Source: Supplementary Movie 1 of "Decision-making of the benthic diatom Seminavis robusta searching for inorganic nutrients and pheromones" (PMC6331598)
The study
The authors film motile cells of the benthic diatom Seminavis robusta near beads loaded with dissolved silicate (dSi, a nutrient needed for the cell wall) or with the sex pheromone diproline, and test how cell size, dSi starvation and sexual induction affect their movement.

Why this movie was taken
It belongs to the choice experiments, in which both bead types are given at the same time. The label "-dSi, induced" means small cells (24–27 µm) starved of dSi and exposed to sex-inducing pheromones, added as spent medium from the opposite mating type. It is a single greyscale microscopy view; no colour marker is described. The frames do not label which object is a dSi bead and which a diproline bead, and this could not be settled from the text. The printed clock (min:s) runs from 00:00 to 10:00; playback is accelerated 50 times. Scale bar 100 µm.

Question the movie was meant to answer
How do starved, induced small cells move and distribute over 10 min when both bead types are present, and does this differ between the beads and elsewhere in the field?

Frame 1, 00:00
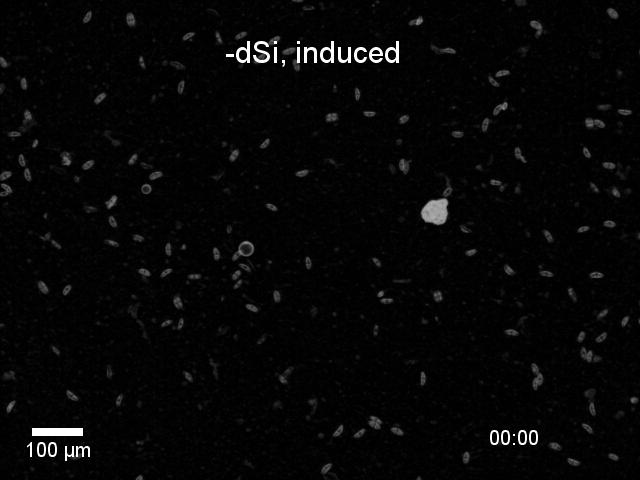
The system is a film of single *Seminavis robusta* cells, pennate diatoms housed in silica frustules, that glide on a surface. In raphid diatoms, motility is thought to come from mucilage secreted through a slit, the raphe, and pulled by an actin-myosin system, so cells run along their long axis and often reverse. Biasing these runs and reversals can bring a cell to a source without true steering.

These cells face two needs. Silicate is required to build new valves, and starvation generally stalls division. Cells this small are also within the sexual size range, and pheromone from the opposite mating type is known to arrest their cycle; in the MT+ mating type it also primes cells to seek diproline (PMC4726125, PMC7865345). The experiment asks which need directs movement when both sources are present.

At time zero the spindle-shaped cells, near the stated 24–27 µm, lie scattered in many orientations, mostly singly. The bright, irregular body, with one cell at its edge, is probably the dSi bead: dSi is usually loaded on aluminium oxide grains (PMC4742965), and in the paper's companion movie, described as attraction to a dSi bead, uninduced cells gather at such a body and ignore spheres. The two ring-like spheres, about 25 and 16 µm across, are then probably resin beads of the kind used for diproline (PMC7865345), though the smaller one's load is less certain. Several cells already lie beside the larger sphere, which one frame cannot separate from chance.

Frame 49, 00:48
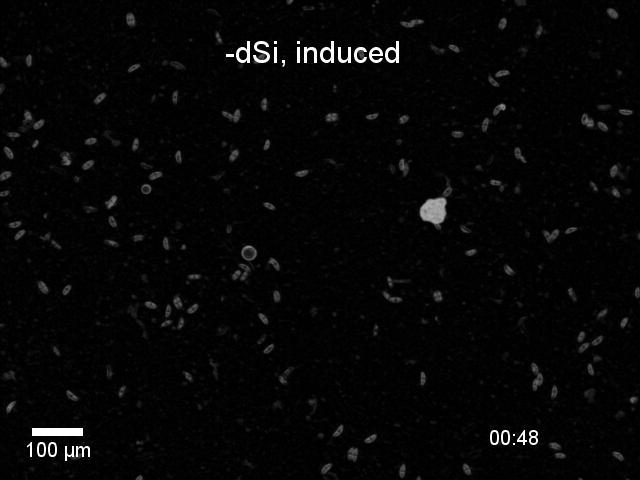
Motility is now established: part of the population glides while the rest stays put. Above the smaller ring-like sphere, one cell covers about 135 µm in 48 s, near 3 µm/s, slowing towards the end. It travels mostly along its long axis, as expected if raphe mucilage grips the surface. Many neighbours have not moved; they may be pausing, poorly attached, arrested or dead.

Contact with the larger sphere does not hold every cell. One touching cell glides around it and off the far side, and the sphere shifts about 10 µm early in this contact, probably pushed or dragged by it. A second nearby cell leaves, travels over 110 µm to two others beside a stationary cell by about 00:40, and is already backing away by 00:48. Because induction used spent medium, the culture is probably one mating type, so this may be chance or local cues rather than pairing. At the bright body, the probable dSi bead, a cell reaches the lower edge by about 00:42. A few cells linger below the larger sphere, but neither sphere nor the bright body gains a clear cluster, so no preference shows yet.

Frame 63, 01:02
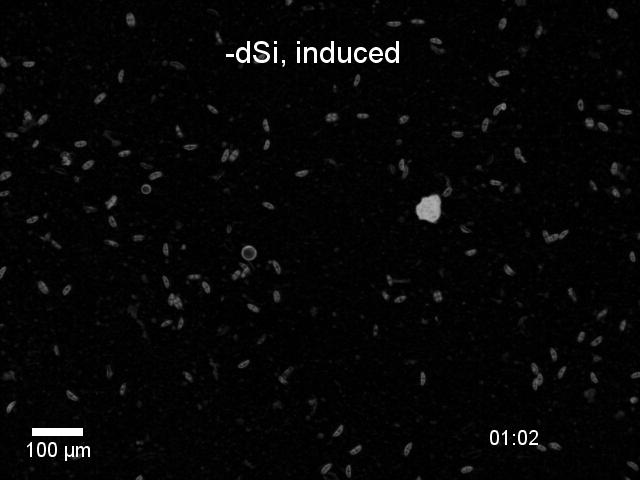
The gliding cells now show a run-and-reverse pattern. Beside the larger sphere, one cell runs about 40 µm away from it by 00:56, then comes back along nearly the same line without turning round, at roughly 5–6 µm/s each way. Such a reversal fits a switch in the direction of raphe traction, probably by a change in actin-myosin drive. It also shows that averages over longer intervals, such as the earlier 3 µm/s, can hide faster runs. The return brings the cell back near the sphere, as local attraction would, but spontaneous reversal explains it equally well.

A single cell can also shift something larger than itself. The cell at the lower edge of the bright body slips beneath it by 00:50, and the body moves about 15 µm; it settles back by about 6 µm while the cell backs out at 00:56–00:58, and the cell slides under again by 01:02. Raphe traction passed on by contact is the likeliest cause.

Far above the larger sphere, two touching cells part. One runs nearly 80 µm, slows, and draws alongside a stationary cell, so contacts both break and form within seconds. The cells lingering below the larger sphere stay, while neither sphere gains a crowd.

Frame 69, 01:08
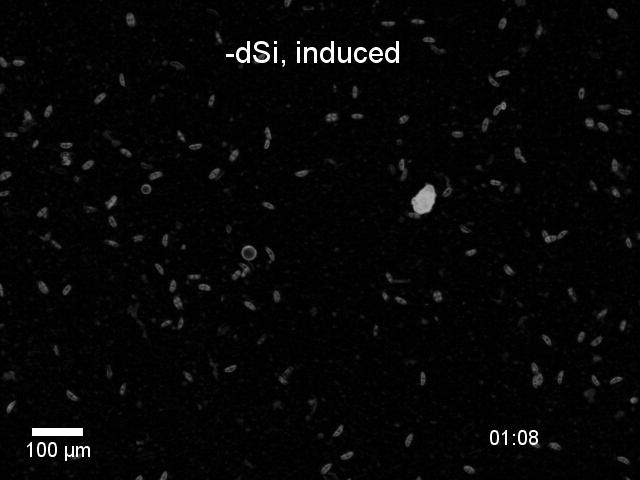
The cell beneath the bright body moves it a second time. Having slipped under by 01:02, it emerges at the lower edge by 01:06 while the body shifts by roughly 20 µm and turns to a narrower profile. Raphe mucilage probably passed the cell's traction on to the body, as nearby cells hold position and flow is less likely. If the body is the dSi bead, this contact shows a source being pushed about rather than a cell being held by it.

Cells also change heading, not only direction along a line. Well above the larger sphere, one cell pivots in place within 2 s, then glides off along its new axis, as expected if one end sticks while raphe traction swings the other. Left of it, one of two adjacent cells leaves along a curve at about 7 µm/s, while another cell glides into end-to-end contact with a neighbour.

Beside the larger sphere, the returning cell covers about 28 µm and draws alongside, but the group below barely changes, so sustained accumulation remains unproven.

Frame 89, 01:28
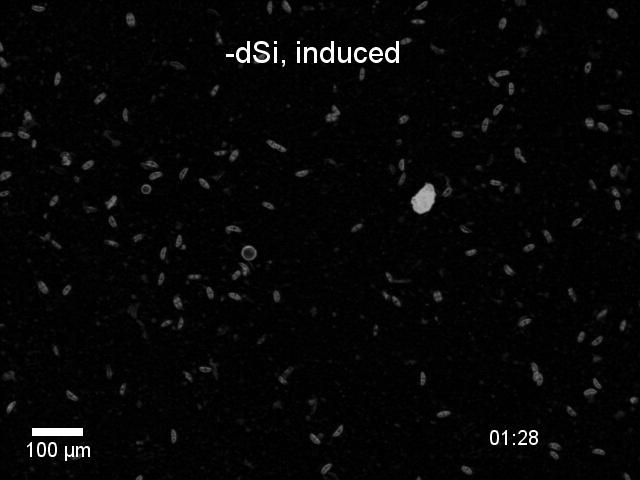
Cells continue to pass the larger sphere rather than stop at it. The cell that had returned now curves closely around it for about 12 s, then moves off the far side, covering roughly 90 µm by 01:28 (about 4–5 µm/s). This could be local search, but the natural curvature of raphe-driven gliding would look similar. The few cells beneath the sphere still stay put.

The bright body supports the mechanical reading: the cell at its lower edge glides about 110 µm away, and the body stays still once it has gone.

Cell contacts remain mostly brief. To the right of the bright body, a group of three breaks up as two cells leave in opposite directions from a stationary one. Well above the larger sphere, though, two touching cells swivel and remain joined along one axis, so contact duration varies. Another cell slows beside a stationary neighbour near the smaller sphere; that neighbour, the sphere or adhesion could be the cause. Neither sphere gains a crowd.

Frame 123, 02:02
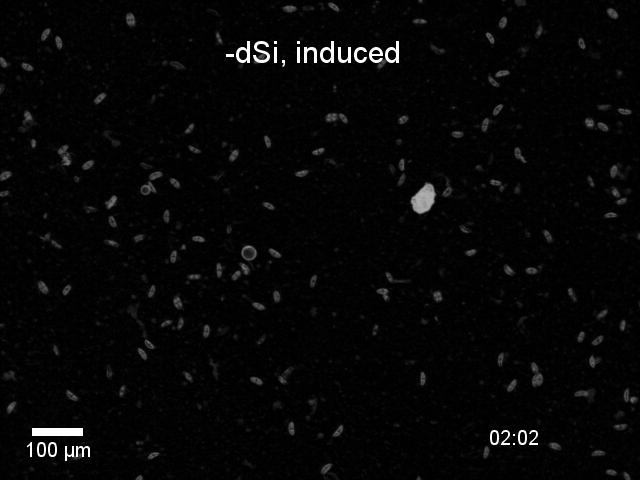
Gliding cells are now reaching both spheres, though arrival does not mean retention. One cell crosses nearly 200 µm from upper left of the larger sphere at roughly 6 µm/s, skirts it around 01:52–01:56, then slows and stops about 50 µm from its centre on the far side. Stopping near a source would keep an attracted cell close, but ordinary changes in raphe traction or adhesion could also cause it; the response described for diproline is directed search with acceleration (PMC12352721).

Another cell first glides away from the larger sphere, pivots at about 01:40–01:44, and then descends past its left side, about 60 µm from its centre, without joining the few cells lingering below. A third, passing farther off, runs by and then backs up about 30 µm, so run-and-reverse is not confined to the immediate surroundings of a sphere.

At the smaller sphere, one cell arrives and touches by 02:02 while a nearby cell moves off, leaving little net gain. The end-to-end pair well above the larger sphere separates within 6 s, which weakens any reading of it as mating. Preference remains unproven.

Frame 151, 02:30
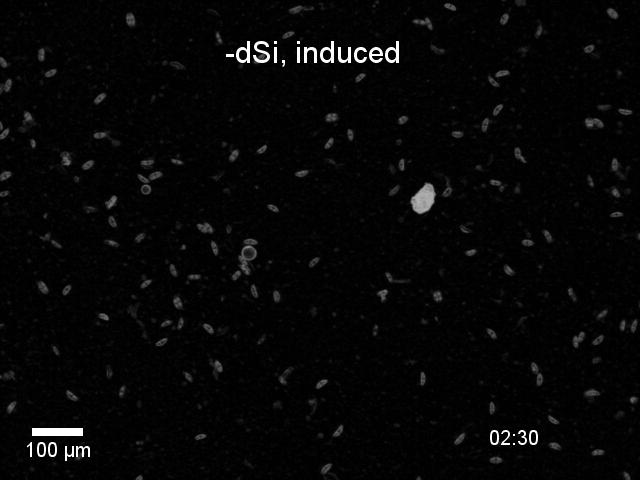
The area around the larger sphere now shows its first modest gain of cells, by slow approach and repeated reversal rather than a directed rush. The cell that had stopped on its far side reverses, works back and forth about 35–50 µm from the centre, and by 02:30 lies against the top. From the left, another glides in at about 3 µm/s and reaches the lower left flank, next to the few lingering below. A third runs about 50 µm down past the sphere, then reverses and climbs about 90 µm. Biased reversals near a cue would retain cells this way, but with so few arrivals, chance or adhesion remains possible.

The smaller sphere does not keep its contact: the touching cell swings round and slips off, although two others glide toward it from above.

Between the spheres, two gliding cells converge and touch by 02:30. One of them came from near the smaller sphere, about 110 µm away, so cells can leave one sphere's surroundings and approach the other's.

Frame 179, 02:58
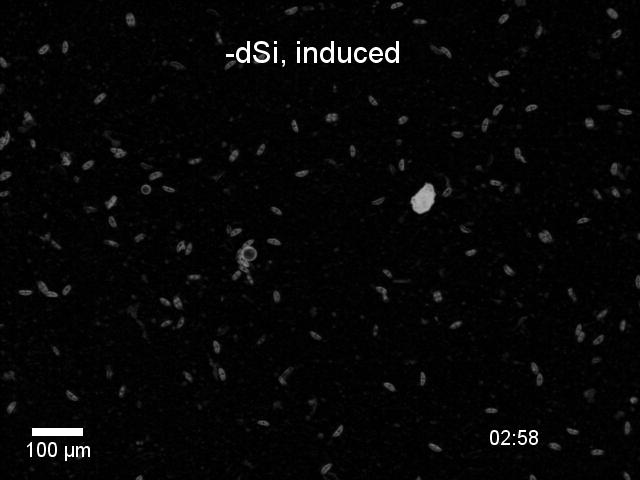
The larger sphere is now retaining more cells, so the modest gain seen earlier continues. The two cells that had met between the spheres edge toward it along with a neighbour, probably at about 3 µm/s. By 02:48 this loose group reaches the left flank, which is still occupied at 02:58, with one cell stopping just short. The cell on top slips off to the right, so turnover continues, and overlap makes the net gain hard to count. Slow approach followed by retention fits attraction better than before, though adhesion among crowded cells could also hold them.

The smaller sphere shows the contrast: a nearby cell backs off to the left, returns along its path by 02:48, and then passes by to the far side without staying.

Away from both spheres, gliding cells also meet. Two draw side by side below and left of the larger sphere, and others touch in the right half of the field, so contact alone is not evidence of bead attraction or of pairing.

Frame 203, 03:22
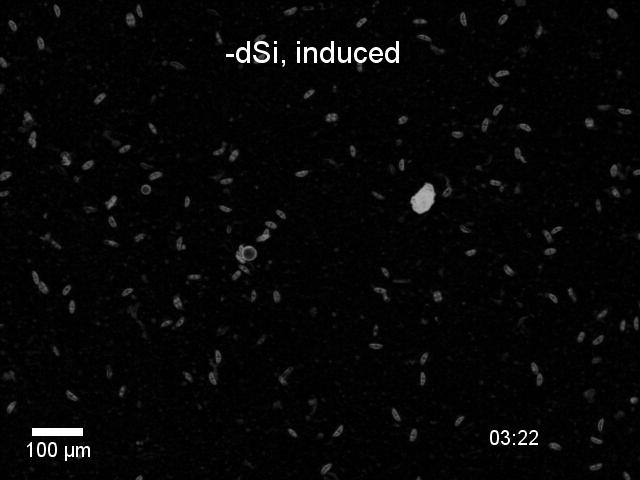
The larger sphere loses part of its small crowd, so the retention noted at 02:58 now looks partly temporary. Cells still hold its left flank and lower edge, but one below glides off downward, while one or two apparently move from its top to the upper right by 03:22. There they line up with a nearly stationary cell, 40–100 µm from the sphere's centre. Attracted cells could reverse and return from that range, so this may be loose local search, but ordinary dispersal fits too.

Traffic between the spheres runs both ways. The cell that had passed the smaller sphere glides about 120 µm away at roughly 5 µm/s, roughly halving its distance to the larger one. Another leaves a side-by-side pair, runs about 90 µm toward the smaller sphere, then stops well short.

Far to the left, a cell glides into a touching pair and one cell exits the opposite side within seconds, leaving two end to end. This probable partner swap argues for collision rather than mating.

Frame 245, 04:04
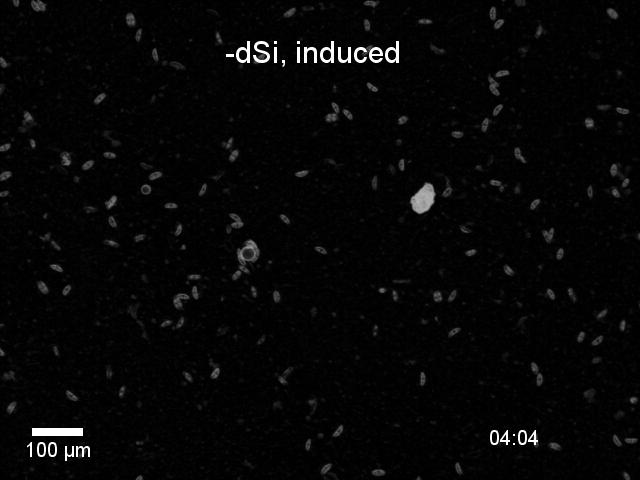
The larger sphere now regains cells, so the dispersal seen at 03:22 was at least partly local search. The closest of the cells lined up at its upper right glides back by 03:36, and cells then hug the top, right and left flanks through 04:04, giving the fullest ring so far. This fits reversals biased by a cue, although crowding and adhesion could still help hold them.

Attraction is not uniform. A second cell from that line glides left above the sphere without joining, and meets another that has travelled over 100 µm at about 3 µm/s from the left; the outermost barely moves. The smaller sphere gains no crowd, and beside the bright body, the probable dSi bead, a single cell wanders without touching. If the identities are right, the pheromone source is filling while the silicate source is not.

Away from the spheres, three cells meet between them at 03:50 and separate by 04:04, while the end-to-end pair far left also parts, favouring collision. Three cells gather below and left of the larger sphere, over 100 µm away, so clustering needs no bead.

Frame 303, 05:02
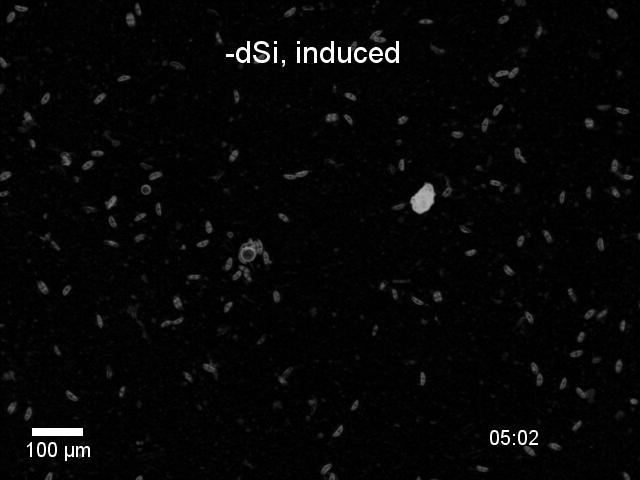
The larger sphere keeps its crowd through turnover and local search, so retention is now sustained for about a minute. One cell glides in from the right, covering roughly 90 µm at about 3 µm/s, and joins the right flank by 04:32. Of the pair above left, one moves onto the top by 04:14, while the other backs off and lingers nearby, where a cell probably from the group below left meets it by 04:52. About seven cells remain close at 05:02, although overlap blurs the count. Continued recruitment favours a local cue biasing reversals, with adhesion perhaps helping.

Other cells ignore it: one passes about 120 µm above, accelerates to 5–6 µm/s, and ends tip-to-tip with a stationary cell.

The group of three below left has broken up, so that cluster was transient. Near the smaller sphere, a cell runs left, returns, then withdraws again without stopping. At the bright body, the lone cell nearby turns and glides up to the left edge by about 05:02, so the probable dSi bead can be reached, but no other cell follows.

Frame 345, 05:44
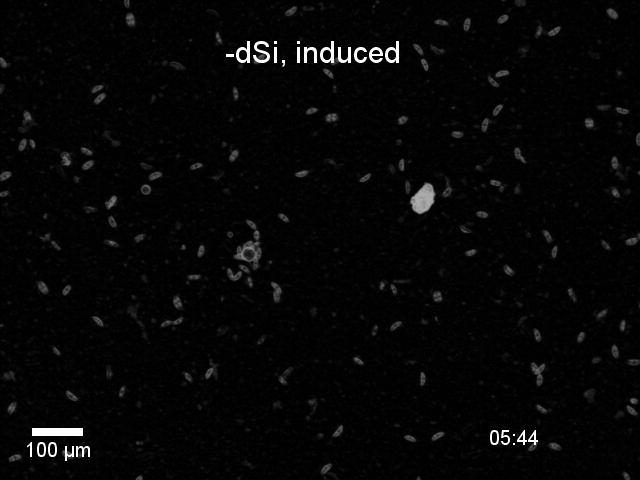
The larger sphere keeps its cells through outward and inward local search, extending retention for another 42 s. Around 05:08–05:24 cells fan out below and to its left and right, yet by 05:44 several press tightly around its rim, with others just above and below; roughly eight to ten are close, although overlap hides the exact number. This return after loosening fits a cue that biases reversals better than passive sticking, though adhesion may help. Loss continues too: one cell probably leaves the right flank and joins a stationary neighbour below.

The other sources hold nobody for long. Near the smaller sphere, a cell passes its right side around 05:12 without stopping. At the bright body, the lone cell slides along the left flank at about 05:12, moves off upward by 05:36 and is back near the flank by 05:44. It searches there alone.

Far to the right, two cells reach a stationary pair from different directions, at about 4 and 2 µm/s, making a group of four by 05:30. By 05:44 one has backed out along its path at about 6 µm/s, leaving three. The tip-to-tip pair noted earlier also separates, again favouring collision over mating.

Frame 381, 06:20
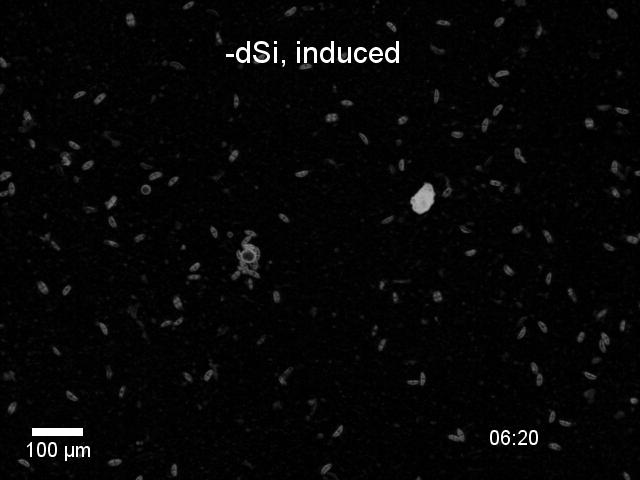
The larger sphere keeps a dense, mobile group of cells, extending retention to more than two minutes since the fullest ring at 04:04. Cells loosely surround it at 05:50–05:56, tighten by 06:02, and at 06:20 cover most of the rim, with several trailing above and below. The cell that had joined the stationary neighbour below comes back by about 05:54, and the crowd gains slightly, to perhaps 10–12 within about 60 µm of the centre, with overlap limiting the count. One cell probably leaves toward the upper left, ending about 80 µm from the centre, so return now only slightly outweighs loss.

The other sources still gain no crowd. One cell drifts toward the smaller sphere but ends about 55 µm short, and the lone cell at the bright body glides off to the lower left after about 05:50.

Far to the right, the group of three shrinks again. One cell swings out of line and glides away about 80 µm at 2–3 µm/s, leaving an end-to-end pair. The cell that had backed out earlier pauses, pivots after 06:08 and heads back down. New contacts form elsewhere by 06:20, including one cell running at about 5 µm/s into a stationary cell's side, so meetings away from beads remain frequent but build no lasting crowd.

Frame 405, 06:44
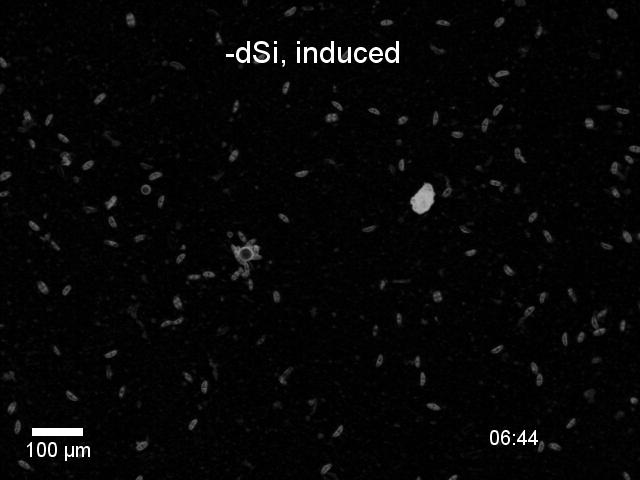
The larger sphere still holds its cells while they keep rearranging. By 06:44 several project outward like spokes and a chain trails below, with no clear change in number. The sphere itself shifts by about 5–7 µm; the crowd's raphe traction may be tugging on it. Continual reorientation without net escape favours cue-biased local search, though adhesion may help.

The smaller sphere remains uncrowded: the cell that had stopped short probably moves past to its lower right, ending about 40 µm away without touching.

In the right half of the field, gliding cells slide along one another. A cell that met a stationary neighbour side-on swings parallel by 06:24–06:28, slides along it and separates near its tip by 06:40, as raphe traction along a touching surface would allow. Farther right, two adjoining cells stay together until about 06:40, then splay apart, while another glides at 3–4 µm/s to within about 30 µm of their neighbour. One end-to-end pair persists, but such contacts still build no lasting crowd.

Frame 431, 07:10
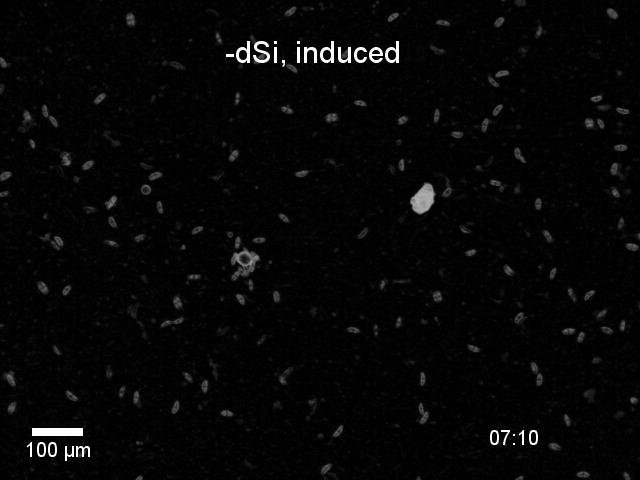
The larger sphere keeps its core of cells, and those cells now seem to be dragging it. It shifts by about 10 µm, mostly from 06:48 to 07:06, while nearby stationary cells hold position, so combined raphe traction is likelier than flow.

The spokes have largely folded back against the rim, but exchange continues. From the left, a cell leaves its stationary neighbour, glides in at about 4 µm/s and reaches the trailing chain by 06:52–06:56. A cell, possibly the same one, then emerges below and moves away at 2–3 µm/s. Another swings off the top and glides right, ending about 45 µm from the centre. Both remain close enough to return, so this is not clear loss.

Around the smaller sphere no cell gathers; the nearest only pivots slightly, about 40 µm away. Elsewhere at left, one cell slides alongside a stationary neighbour. Below, another pivots until 06:52–06:56, then glides off at 6–7 µm/s, so vigorous movement continues without a bead contact.

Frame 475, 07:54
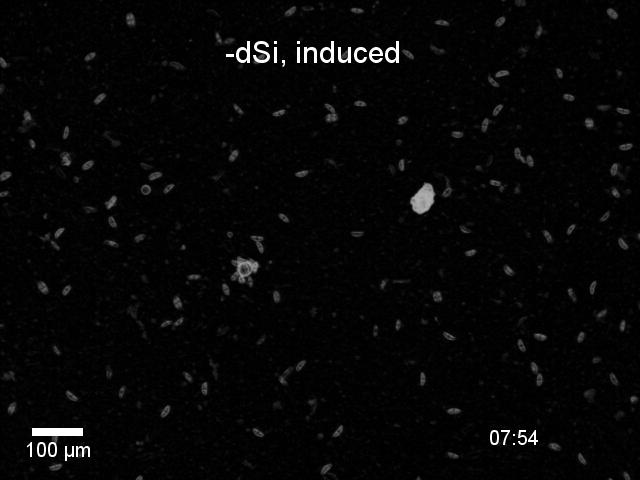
The larger sphere's cells show their clearest local search yet, because cells that leave it come back. The one that swung off the top glides to about 110 µm from the centre, reaches a stationary cell by 07:32, then probably reverses and returns to within about 65 µm. The cell below pivots by 07:40, then glides toward the sphere at 1–2 µm/s. Another arrives from the left and meets a cell above the rim. Such returns favour a cue biasing reversals over adhesion alone.

The sphere hardly moves until 07:40, then shifts about 20 µm, mostly after 07:48. At about 3 µm/s, this matches gliding speed, while stationary neighbours hold still, so the crowd's raphe traction probably pulled it.

Beside the smaller sphere, one cell probably passes around at 40–45 µm without touching. Far below the larger sphere, a cell joins two others for about 24 s, then backs off, whereas the bead crowd persists with no clear change in number.

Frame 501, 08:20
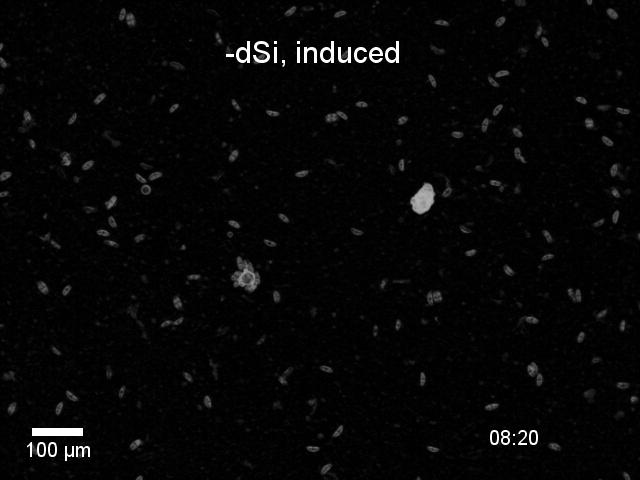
The larger sphere keeps its dense crowd through return and departure at once. The cell below it pivots in place by 07:58, then glides slowly onto the rim by about 08:12–08:16, completing the return begun earlier. The pair above separates by 08:04; its members drift outward and end roughly 80 and 100–110 µm from the centre, still near enough to reverse. This supports cue-biased search around a source, with adhesion perhaps helping. The sphere's shift slows: about 15 µm of a roughly 20 µm displacement comes before 08:04, suggesting the cells' raphe traction no longer pulls as strongly in one direction.

A cell reaches the smaller sphere. Probably the one to its right, it lies against the upper edge around 08:16, but by 08:20 it is already sliding off toward the upper left with only its tip near the rim; one brief contact is not retention.

In the right half, gliding cells draw alongside others to form two side-by-side pairs. Parallel alignment can accompany diatom mating, but earlier pairs parted, so collision remains likely.

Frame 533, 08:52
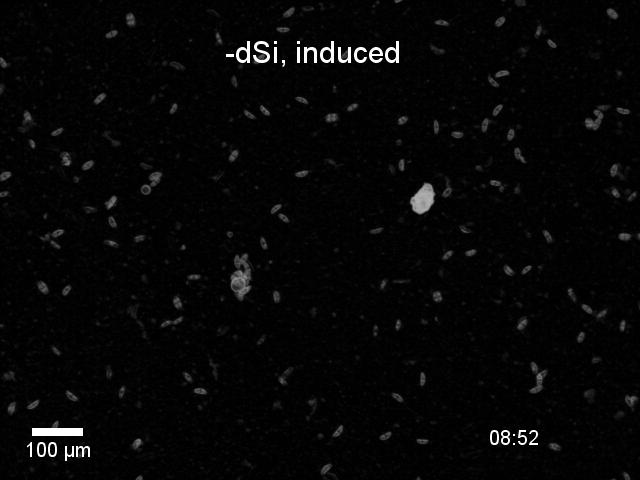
The larger sphere keeps most of its crowd, but the cells now work as a looser, lopsided group. Their raphe traction probably drags the sphere again: it moves about 20 µm down and left by 08:32, then stops, so the weakening seen earlier was only a pause. One cell slips off the top and lingers just above. Others extend toward it until, by 08:48–08:52, a loop reaches about 50 µm from the centre. Staying this close fits local search, though adhesion between cells may help.

Farther out, one cell pivots to point more steeply toward the sphere. Another stays put until about 08:36, then runs away at roughly 6 µm/s and joins a stationary cell some 165 µm off, so not every departing cell returns.

The smaller sphere now also draws a cell back. The one that slid off runs about 50 µm from its centre by 08:28, reverses along the same line, touches the rim again by about 08:40 and wedges between it and a stationary neighbour. One such return could be chance, and no second cell joins. In the right half both side-by-side pairs separate, favouring collision over mating, while a short-lived cluster of about four forms around a stationary end-to-end pair.

